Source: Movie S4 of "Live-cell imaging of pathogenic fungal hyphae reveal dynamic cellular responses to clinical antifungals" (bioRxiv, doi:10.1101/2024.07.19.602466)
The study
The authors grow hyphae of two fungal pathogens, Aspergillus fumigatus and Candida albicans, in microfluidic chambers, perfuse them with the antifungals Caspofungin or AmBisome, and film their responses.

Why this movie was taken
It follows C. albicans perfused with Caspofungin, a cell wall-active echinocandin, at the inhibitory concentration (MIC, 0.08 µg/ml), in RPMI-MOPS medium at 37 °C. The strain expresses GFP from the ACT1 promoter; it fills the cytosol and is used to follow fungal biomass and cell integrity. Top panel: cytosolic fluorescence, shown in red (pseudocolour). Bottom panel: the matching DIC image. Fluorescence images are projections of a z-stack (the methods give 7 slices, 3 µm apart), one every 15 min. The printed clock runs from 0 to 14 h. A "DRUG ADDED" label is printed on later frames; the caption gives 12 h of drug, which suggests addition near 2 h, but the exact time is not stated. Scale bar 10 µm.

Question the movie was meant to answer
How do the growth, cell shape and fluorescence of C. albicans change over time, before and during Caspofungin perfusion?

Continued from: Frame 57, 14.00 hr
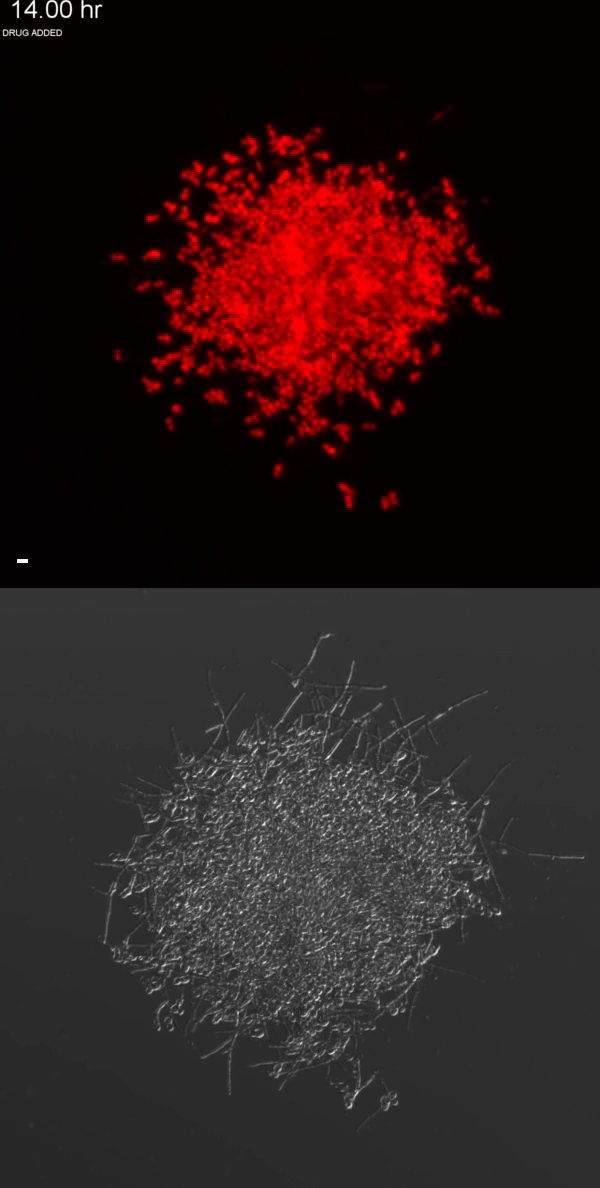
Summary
*C. albicans* hyphae grow by delivering vesicles to the apex, where glucan synthase adds β-1,3-glucan to wall stretched by turgor. Caspofungin inhibits that enzyme. One hyphal cell (0 h) becomes a branched mycelium by 3.75 h and a dense colony by 8.5 h. Its leading tip keeps advancing at roughly 25-30 µm/h, and new laterals form behind it, although the drug label is present from 1.75 h. Enough wall is therefore made for about 7 h, probably through residual synthase activity or compensating chitin, known for low echinocandin doses [PMC2271054]; neither is visible here.

Tolerance then fails. By 8.75 h the apical parts of several outer hyphae lose GFP, and outward growth stops by about 9.0 h. Over the next 1-1.5 h the sparse periphery loses more than half its GFP-covered area while walls remain in DIC, as expected if cytosol leaks out. Scattered compartments survive, probably behind septa. From about 10.75 h survivors grow rounded outgrowths; the clearest has two round cells by 11.75 h and a fourth forming by 13.75 h, which is best read as isotropic, yeast-like budding. Sporadic lysis continues to 14 h, but the core keeps its GFP.

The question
Before the drug, growth is rapid, filaments are narrow and GFP is weak. During perfusion, extension, branching and narrow shape persist to about 8.5 h, and a lone hypha stays equally faint, so the brightening core mostly reflects overlap. Outward growth then stops, peripheral hyphae lose GFP, and survivors become rounded, brighter and budding.

The movie answers the question clearly for the colony edge: compare 0, 3.75 and 8.5 h with 12 and 14 h. It answers only partly for the core, where overlap hides single cells and late brightness begins to saturate. Drug arrival is not measured, and this movie has no untreated colony. The study's Movie 2 does: its untreated colony stays hyphal and fills the field, while its Caspofungin colony collapses and rounds up, which supports blaming the drug. Retained GFP alone does not prove viability, but new buds show that some survivors were still growing.

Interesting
1. Collapse is delayed by about 7 h of growth, then spreads over 1-2 h. In Movie 2, GFP area starts to fall only about 4.5 h after its label. Wall defects could accumulate to a threshold, or effective exposure could differ with colony density or flow. The timing is clear, the cause uncertain. Tests: vary drug timing and colony age, track a perfused dye, and add osmotic support.

2. The edge empties while the core stays fluorescent. Fast-growing hyphae may carry more drug-made wall, or crowding may limit drug access; mature *Candida* biofilm matrix is known to sequester antifungals [PMC5885036], though this colony is young. The edge loss is certain; core protection is only moderately likely, since overlap could hide dead cells. Tests: confocal imaging with propidium iodide and labelled Caspofungin, in sparse and dense colonies.

3. Survivors swap a narrow apex for rounded budding. New wall is evidently still made, but tip polarity is lost or abandoned. Successive buds are well supported on the best-isolated survivor; septal sealing and a true hypha-to-yeast programme are guesses. Movie S5 shows no return to long hyphae within nearly 5 h of drug-free medium. Tests: label septa, chitin and a polarity marker such as Mlc1 or Spa2, and add yeast- and hypha-specific reporters.

